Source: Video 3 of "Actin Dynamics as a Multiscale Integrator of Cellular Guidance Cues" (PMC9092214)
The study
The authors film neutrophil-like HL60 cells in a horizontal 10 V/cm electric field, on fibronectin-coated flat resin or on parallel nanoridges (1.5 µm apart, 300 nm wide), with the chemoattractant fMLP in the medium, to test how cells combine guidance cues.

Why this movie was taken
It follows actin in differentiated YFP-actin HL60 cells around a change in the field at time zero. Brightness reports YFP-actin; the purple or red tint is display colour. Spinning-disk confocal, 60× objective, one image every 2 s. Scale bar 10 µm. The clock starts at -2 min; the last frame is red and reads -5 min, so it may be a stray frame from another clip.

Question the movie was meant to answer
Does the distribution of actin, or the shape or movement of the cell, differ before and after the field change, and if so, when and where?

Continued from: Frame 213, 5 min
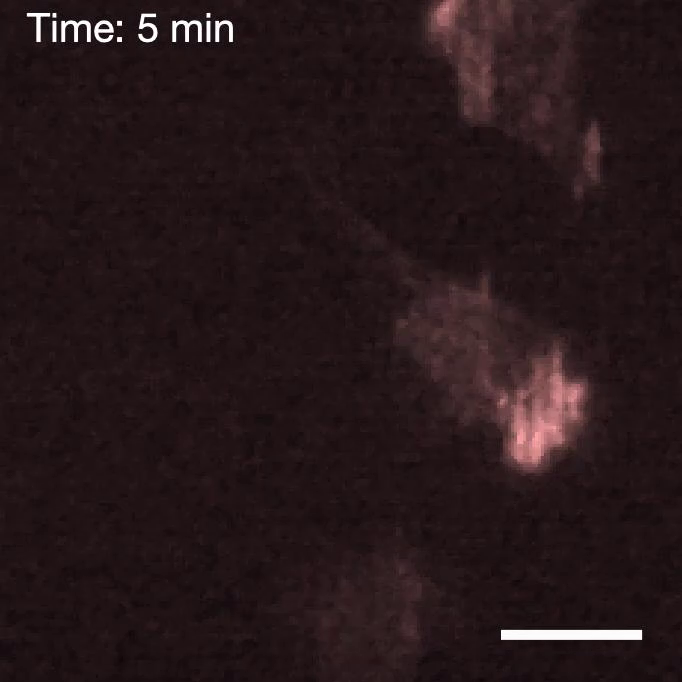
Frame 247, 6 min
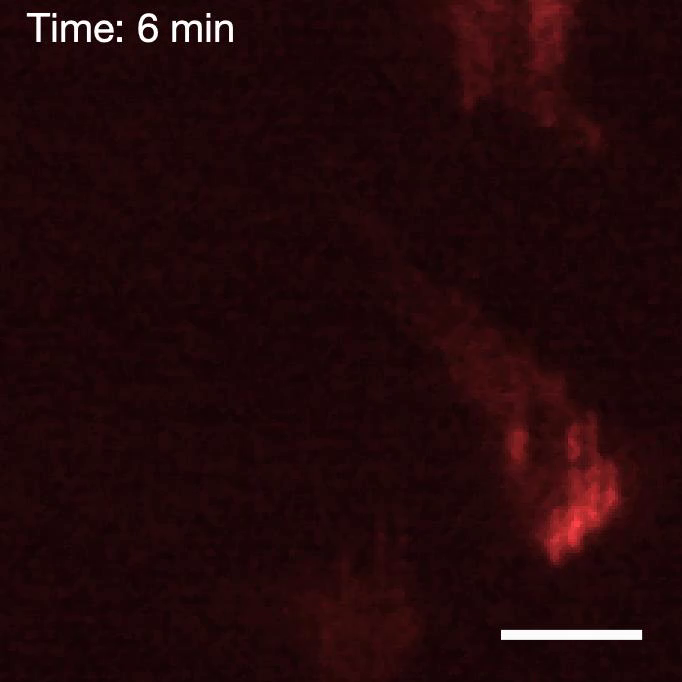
The main cell turns mostly along the ridges: its front glides lengthwise without pause but crosses ridges in steps. The YFP-actin tip advances steadily by about 6.5 µm along the ridges. The outer edge holds still for roughly the first half, then jumps about 1.5 µm, one ridge spacing, and gains another micrometre or so by the end. Ridges probably let Arp2/3-driven assembly continue along them, whereas crossing requires a new bridge.

The front's densely packed streaks then hollow out from the middle. One inner streak stays on its ridge, shrinking to a spot as actin concentrates into a diagonal leading band. Its fixed position supports disassembly in place rather than transport forward. The body narrows and follows, probably squeezed by myosin II.

The neighbour withdraws its far tip by about 3.5 µm along the ridges and builds a new actin streak on the side matching the main front. This only weakly revives a shared field bias. The third cell shows thin ridge-parallel processes, either filopodia or retraction fibres.

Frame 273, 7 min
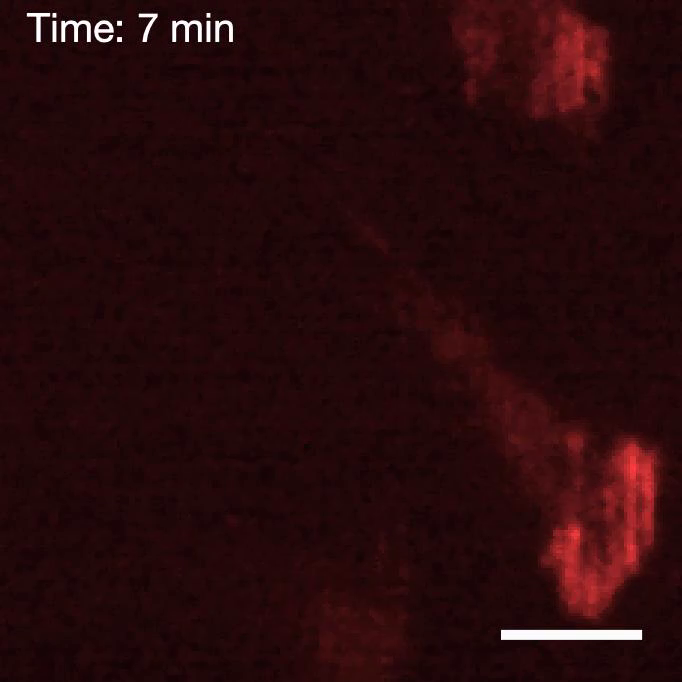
The main cell keeps turning diagonally and widens its front, with the same two modes of growth. The YFP-actin tip advances fairly steadily along the ridges, by nearly 4 µm. The outer edge first holds, then bulges twice, and each bulge spreads along the ridge into a straight streak, for a total gain of about 2.5 µm. The new outer streak also lengthens backward toward the neighbour, as if Arp2/3-driven assembly runs both ways along a newly reached ridge.

Behind it, one inner spot fades early, while another barely moves as the front leaves it, again favouring disassembly in place. The front then hollows into a U, and its inner arm puts out a small lobe on the opposite side, so it could split. The narrowing body stretches toward a still-anchored tail, so rear release now lags.

The neighbour fills and widens its lobe by nearly 3 µm on the matching side as its other arm dims, modestly reviving the case for a shared field bias. The third cell builds no front.

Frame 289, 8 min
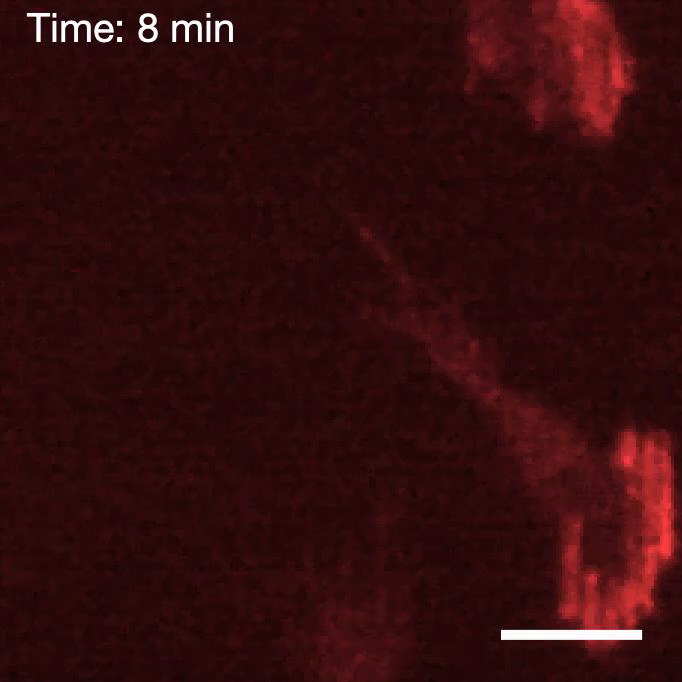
The main cell keeps one connected front and takes another step across the ridges, so the split I thought possible does not happen. The inner arm's small lobe smooths away early, and that margin draws in by about 1 µm, leaving a thin ridge-parallel streak. On the leading side, a bulge appears midway along the edge and spreads into a straight YFP-actin streak, about 1.2 µm farther out. The tip grows about 2 µm along the ridges.

The previous outer streak survives mainly as a stub at its rear end, still on its ridge, again favouring disassembly in place over forward transport. The front's hollow widens as its last body-side spot fades. The long tail barely follows, so rear release still lags, probably because adhesions resist myosin II.

The neighbour advances diagonally too, by about 1.5 µm both across and along the ridges, while its other arm's margin withdraws about 1 µm. This strengthens the case for a shared field bias, though the dim third cell still builds no clear front.

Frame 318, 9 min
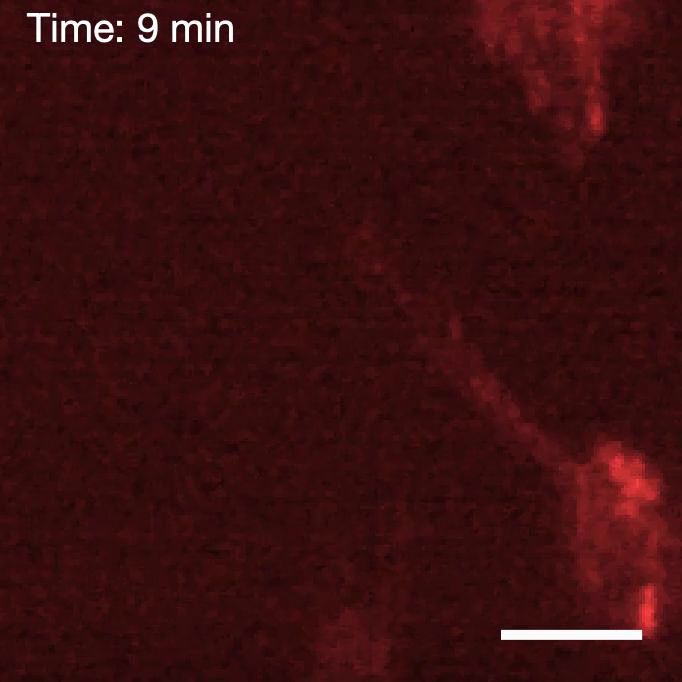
The main cell takes its front apart while its body catches up, soon after its outer edge reaches the border of view. The edge first moves a little farther across the ridges and touches the border for roughly 20 s, so a further step there could have gone unseen. The inner arm fades early and the dim cytoplasm fills the hollow. The outer rim then breaks up in place and draws back inside the view by up to about 1 µm, leaving a YFP-actin streak at the leading tip and a cluster at the front's rear end. The tip draws back slightly too, so assembly has probably fallen below disassembly along the rim.

The rear cluster then becomes compact and spreads about 1.5 µm across the ridges, away from the former leading side. It could be contracting cortex or, as with the earlier spot, the seed of a new front. The tail thins as the body moves forward, but its faint end stays nearly fixed, so rear release still lags.

The neighbour's matching margin also withdraws about 2 µm, leaving a narrow actin streak at its tip, and the third cell shrinks to a dim patch. The shared advance is therefore not sustained, though bleaching or focus drift may add to the dimming.

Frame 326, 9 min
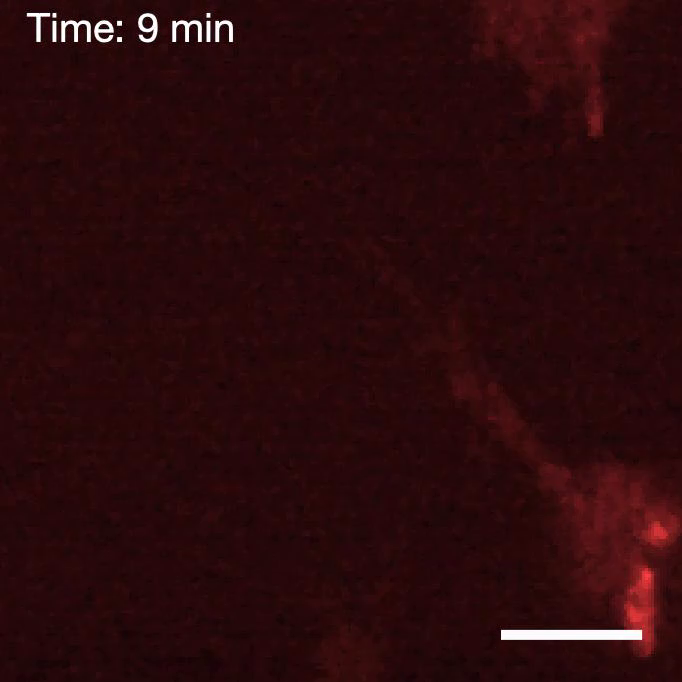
The main cell shifts the balance between its two front remnants toward the leading tip, without settling it. The rear cluster of YFP-actin first loosens and fades, and the margin behind it draws in by about 1.5 µm, leaving one compact, bright spot on the outer side. The cluster therefore did not become a front facing away from the leading side. Meanwhile the tip streak lengthens from about 4 to 6 µm, growing both ways along its ridge, and thickens toward the body. Assembly has probably restarted there, guided along the ridge. The outer spot could be a retraction remnant or a new sideways bulge, but it lies too near the edge of view to judge.

The tail's thicker part draws in slightly while its faint strand lingers, so release still lags. The neighbour keeps its tip streak in place without advancing. Background and cells darken together, so general dimming is not evidence of actin loss.

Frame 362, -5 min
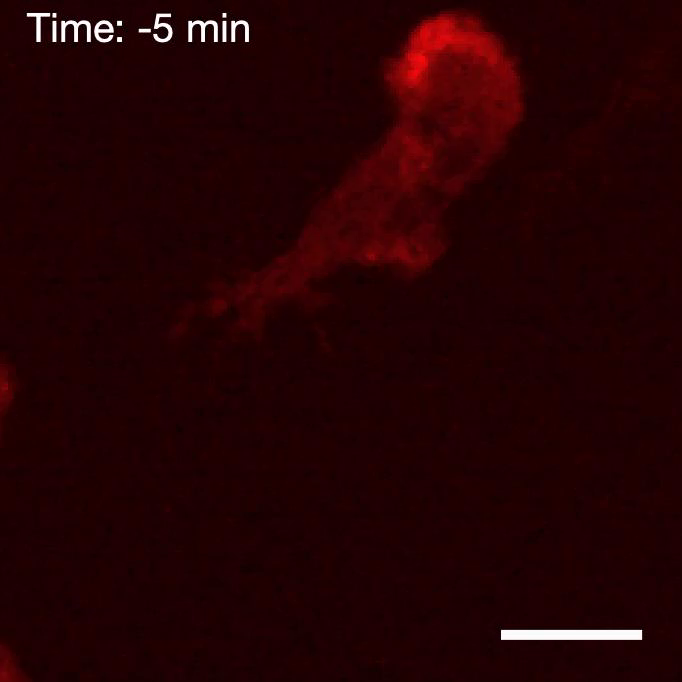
The main cell reopens the contest between its two front remnants, and the leading tip loses. YFP-actin first bridges the outer spot and tip streak into one band. Its rear end then grows about 4 to 5 µm along the ridges, away from the tip, as the tip thickens into a streaked patch and withdraws by about 6 µm. The band splits again and the patch shrinks while the spot stays bright, so the spot was an active site. Rac and Arp2/3 activity has probably shifted along the ridge, but the band lies at the edge of view and any sideways advance is out of sight. The tail strand lingers, and the neighbour's tip draws back about 1 µm.

The final -5 min view continues nothing here: it repeats the closing image of the companion flat-resin movie. That explains why its elongated cell, with actin around one rounded end and a side patch, shows no parallel streaks, and why its frayed end looks like a trailing rear.

In the main sequence, the front turned to the opposite side within about two minutes of the field change and kept advancing that way until it reached the view's edge. A field response fits this well, but one cell with inconsistent neighbours cannot prove it.

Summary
HL60 cells move by assembling actin at a front, probably through Rac and Arp2/3, while myosin II probably contracts the rear. Here actin streaks recur at fixed positions about 1.3 µm apart, which fits nanoridges perpendicular to the field; the companion flat-resin cell shows none.

From -2 to 0 min, the main cell merged two protrusive areas, then committed to one flank, which advanced about 4 µm across the ridges as its rear drew in. About 6 s after zero, YFP-actin began to gather on the opposite margin. It condensed into a spot, outshone the old front by about 24 s, and by 1 min had grown into a second front, while the old one kept advancing for over a minute. By about 2 min the new front dominated and the old flank had shrunk to an actin-poor tail, which let go before 3 min.

The new front then advanced across the ridges at about 3 µm/min until it met the view's edge near 8 min, adding growth along the ridges from 5 min. It was then dismantled, and its two remnants competed at the border. Actin streaks often faded where they lay as new ones formed ahead, so the front advanced by turnover.

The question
Yes for this cell: actin, shape and direction all differ. Before zero the front lies on one flank and moves that way; by about 2 min it lies on the opposite side, and the cell travels there until it reaches the border.

The clock rounds to the nearest minute, so zero falls about 2 min into the clip, where the display tint also switches, as it does in the companion movies. The seed therefore follows the change by seconds; it was absent for the preceding 40 s. Companion cells on flat resin and on parallel ridges, filmed through the same reversal, also move their fronts from the same old side to the same new side, over several minutes. A field response is thus well supported. It is not proven: there is one main cell per condition, neighbours responded inconsistently, no clip lacks the field change, and a 6 s onset could be chance. The -5 min images are stray copies from the flat-resin movie and should be excluded.

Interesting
1. The main cell reversed by building a front at its former rear before the old front collapsed, whereas the companion flat-resin cell swung its existing front round in a U-turn. In giant Dictyostelium cells, actin waves likewise switch directly on ridges but U-turn on flat surfaces after field reversal [PMC8942472]. Ridges may confine the old front so that a rear site can compete for Rac activators or actin. The sequence is clear but rests on one cell each, and the mechanism is a guess. Imaging Rac and myosin reporters across many reversals on both surfaces, with unswitched controls, would test it.

2. Fronts glided along ridges, but across them sometimes held for half a minute and then moved about one spacing, after a bulge spread lengthwise; at other times crossing was nearly continuous. Crossing may need a new membrane bridge. I am only moderately sure of the stepping. Varying the spacing should change the step size; partial Arp2/3 inhibition would test the bridging.

3. The old front lost actin while almost stationary, and its tail released about a minute later. Adhesions may outlast the protrusive actin. The order is fairly sure in this one cell; the cause is not. Imaging paxillin or integrin with actin, and inhibiting myosin II or varying fibronectin, would test whether adhesion or contraction sets the delay.

